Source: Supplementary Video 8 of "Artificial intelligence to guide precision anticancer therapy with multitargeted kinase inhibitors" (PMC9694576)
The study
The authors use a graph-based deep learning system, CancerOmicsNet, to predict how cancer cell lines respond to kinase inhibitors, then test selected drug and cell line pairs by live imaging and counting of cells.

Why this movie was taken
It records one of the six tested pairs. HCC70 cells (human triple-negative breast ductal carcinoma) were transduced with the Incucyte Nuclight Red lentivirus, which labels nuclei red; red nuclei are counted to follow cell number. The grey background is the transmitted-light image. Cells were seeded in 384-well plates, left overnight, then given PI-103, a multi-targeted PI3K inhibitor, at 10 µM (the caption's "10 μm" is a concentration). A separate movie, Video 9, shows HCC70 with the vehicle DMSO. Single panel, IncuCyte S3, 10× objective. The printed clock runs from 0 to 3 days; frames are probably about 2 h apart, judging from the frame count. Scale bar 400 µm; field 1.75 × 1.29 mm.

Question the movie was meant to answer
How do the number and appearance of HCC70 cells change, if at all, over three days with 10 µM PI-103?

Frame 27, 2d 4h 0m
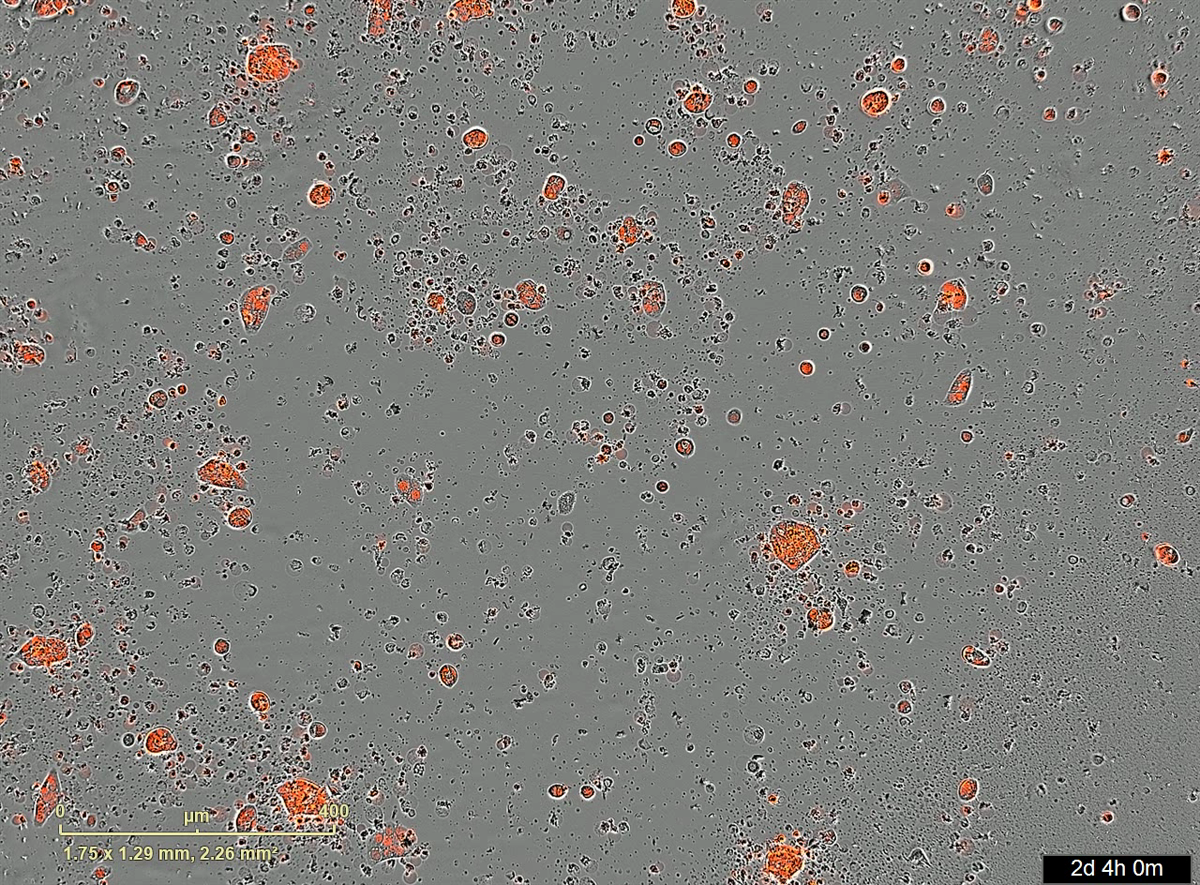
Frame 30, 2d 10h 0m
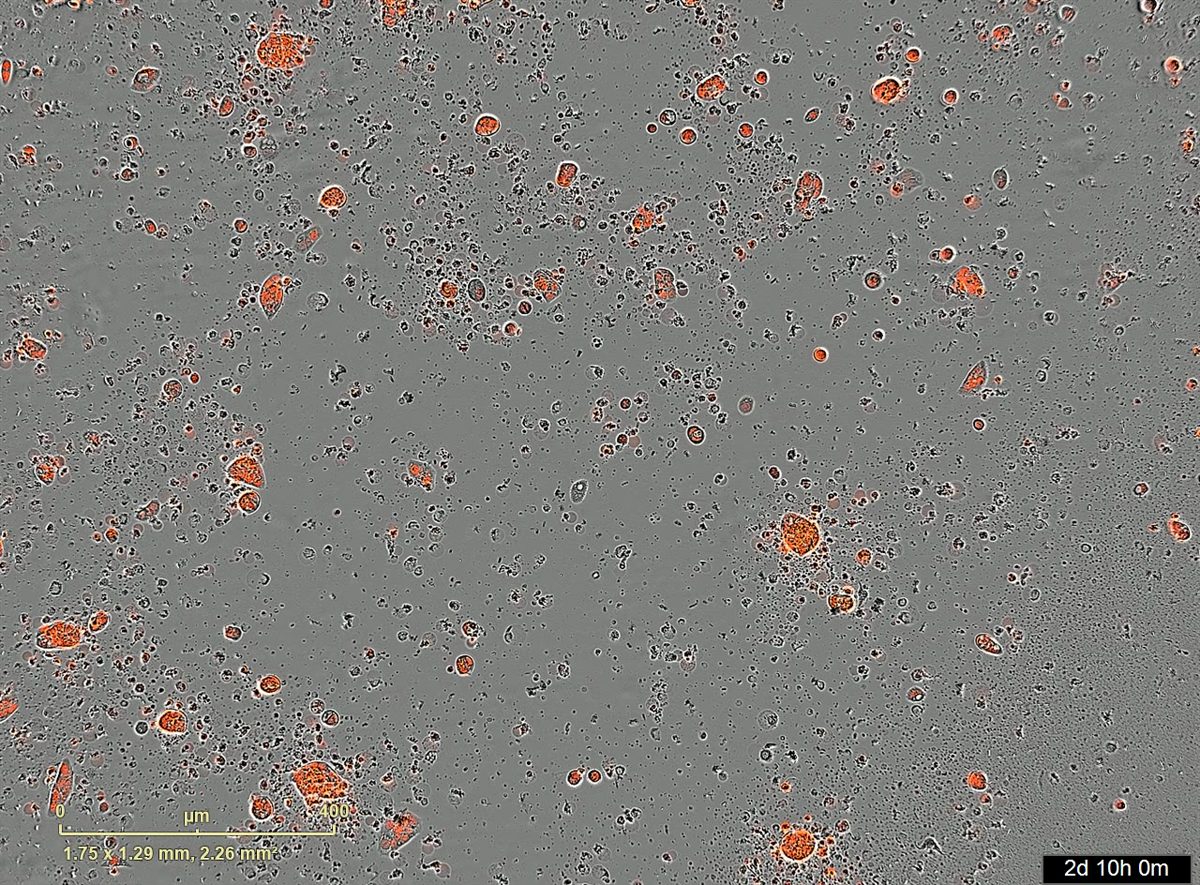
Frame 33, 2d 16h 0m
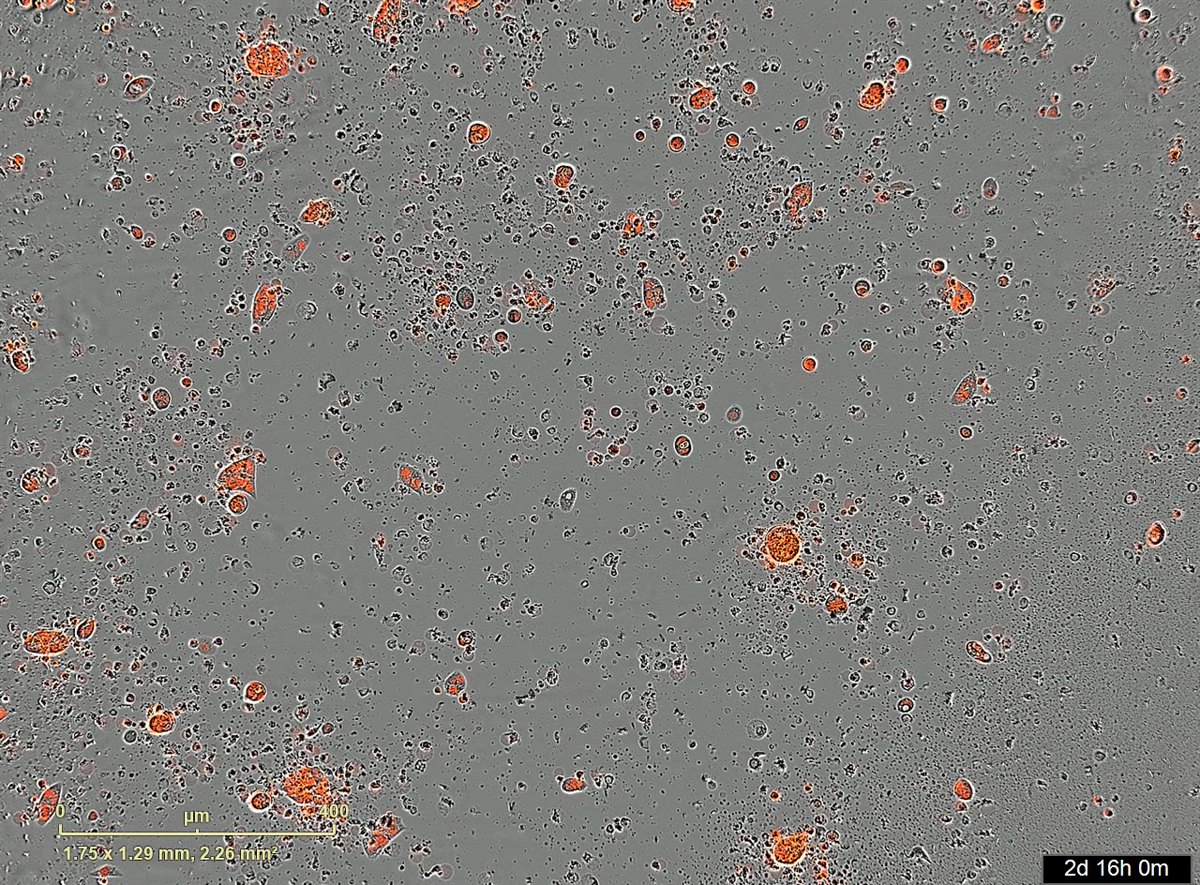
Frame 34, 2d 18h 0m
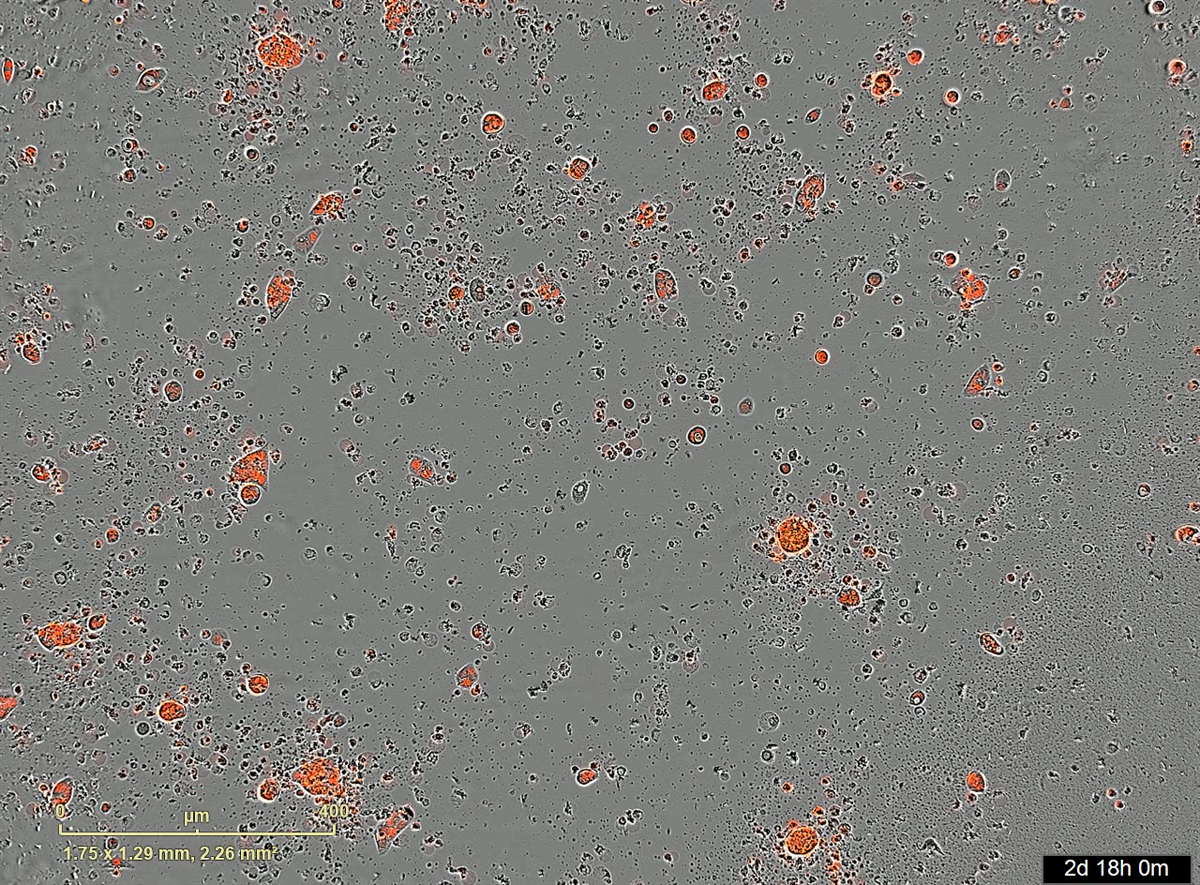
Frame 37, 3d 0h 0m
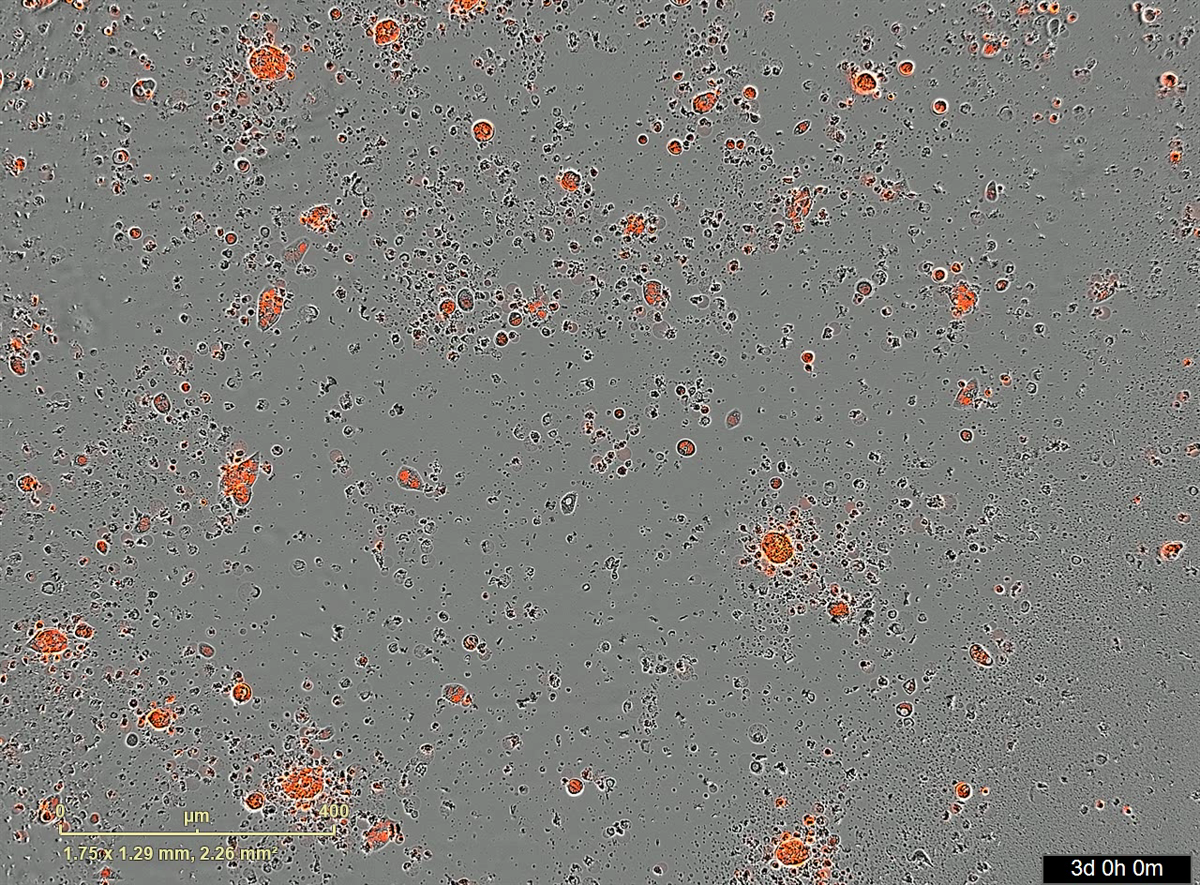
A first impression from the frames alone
A cell or tight cluster that stayed round for about two days flattens late under drug and stays spread. In the frames, a small round, phase-bright labelled body stays isolated at this place for most of the movie. Around 2d 10h to 2d 14h it becomes a thin, pale cell with a visible nucleus, and it stays flat to 3d while larger groups nearby shrink. Inference: this may be an arrested but viable cell regaining adhesion and Rac-driven spreading, a drug-tolerant state, or a local fall in active drug. PI-103 is known to be metabolically labile in vivo, but whether HCC70 cells deplete it here is unknown. Simple late settling, or loss of dying neighbours from a tight cluster, could look the same.

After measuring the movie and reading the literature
One of thirteen round tumour bodies briefly flattens
Under a PI3K-blocking drug, one of 13 small rounded tumour bodies followed released two small dying-looking bodies late on day three and flattened for some hours before shrinking back, while six others that released similar bodies did not flatten.

The tests that would settle the cause cannot be run on this movie: there is no death dye, membrane label, drug level or phospho-Akt reading. The one causal test that could be run, whether release of dying bodies leads to flattening, came out against: 1 of 7 releasing bodies flattened.

The first reader saw a small round body in the lower left flatten late under PI-103 and stay flat. The flattening is real; the persistence is not. After drift correction one red object is followed from first to last frame. It stays compact for about 58 hours, about 280 square micrometres in the round frames measured. At 2d 10h one side becomes lobed; by 2d 14h two small dark bodies lie free, and a thin pale cell with one nucleus is left between them. On raw frames its bright rim drops from about 235 to 185 and local red nearly halves while the whole field barely changes, so focus, fading and scaling are excluded. The cell reaches one and a half to almost twice its former area, then contracts to the starting value by 3d.

The reader suggested renewed adhesion of a drug-tolerant cell or a local fall in drug. Nothing supports that beyond the timing. Twelve of 13 round bodies followed did not flatten. Late round-to-flat changes also occur in vehicle and with GW2580, in one or two examples each; I have no rates there, because tracking failed in the controls.

The best account is modest: a tight cluster lost dying members and what was left flattened for some hours. The release is seen; that it was a cluster, that the bodies were dying and that the rest was alive are inferred. Release is common among the round bodies, 7 of 13, and usually is not followed by spreading: five of the other six stayed round and one collapsed, although two had little time left. A spread group elsewhere contracted, gave off bodies and re-flattened, a partial match. So the flattening may be chance cycling of shape.

In the passages and figures examined, the source paper gives only counts and growth-rate values for this pair; its cell images are of another line. The nearest opened paper shows HCC70 flat on rigid surfaces and compact in gel. What is new is one timed episode, of low interest.

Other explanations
1. One large or multinucleate cell throws off fragments, or divides with dead daughters, and one part spreads (about 18%). For: small bodies, lobed red before. Against: no mitotic figure, though 2 h spacing could miss it.
2. Ordinary round-to-flat cycling of HCC70, release coincidental (about 18%, raised after the census). For: 6 of 7 releasers did not flatten; a single DMSO cell flattens at frames 12-14, a DMSO body rounds at 23-27 and is spread from 28 to about 35, a GW2580 body flips flat at frames 22 and 25. Against: close timing with release.
3. Drug-tolerant re-adhesion, Rac-driven spreading, or falling drug (about 5%). For: spreading happened under drug. Against: also seen in vehicle; 12 of 13 round bodies did not flatten; area back by 3d; field red keeps falling; no rebound at 10 uM in Fig. 5F. Drug level, phospho-Akt and Rac were not measured, so it is not excluded for one cell.
4. A dying cell collapsing or thinning (about 3%). Against: smooth pale cytoplasm, intact single nucleus. For: it shrinks again and loses red.
5. Drift, focus or identity artefact (under 1%): excluded by checks.

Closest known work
Nearest opened: PMC5817938 (passages): HCC70 is flat on rigid surfaces and forms compact round spheroids in hydrogel. Same: both forms belong to this line. Differs: no drug, no time-lapse, no switch. What is left as new: only one timed round-to-flat-to-shrinking episode with release of two bodies under PI-103.
PMC9652152 (passages opened): PI3Kbeta or AKT inhibition in PTEN-null lines including HCC70; strong apoptosis with Mcl-1 inhibition, little effect of single agents at 24 h, resistance through pathway reactivation. Same: line and pathway. Differs: drugs, no single-cell spreading.
PMC9166643 (passages opened): anastasis review; recovery usually after the stimulus is removed. No washout or apoptosis marker here, so a distant lead.
PMC7923228 (passages opened): PI-103 prodrug; cites efforts to improve PI-103 bioavailability; does not test loss of PI-103 in HCC70 culture.
PMC9465044 (not opened, abstract opening): shear-induced extrusion of apoptotic cells from MCF10A acini.
Searches in checks returned no paper showing this sequence in HCC70 under PI-103.

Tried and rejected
Identity swap or drifting debris and focus or display change (raw frames): rejected. Halo and bright-pixel values from interpolated frames were discarded because sub-pixel shifting changes them. Automatic halo-loss screen: found the target, but most other PI-103 hits were corpses, ghosts or merged objects, and it missed visible GW2580 flips, so it gives no rates. Control census: most DMSO and GW2580 tracks were lost or jumped to other objects, so no drug-versus-vehicle rate can be given. Release as a sufficient trigger of flattening: counted, and came out against (1 of 7). Absorption of an early neighbour that vanishes after frame 15: the tracked body's red does not rise. PI-103 depletion in culture: no measurement found.

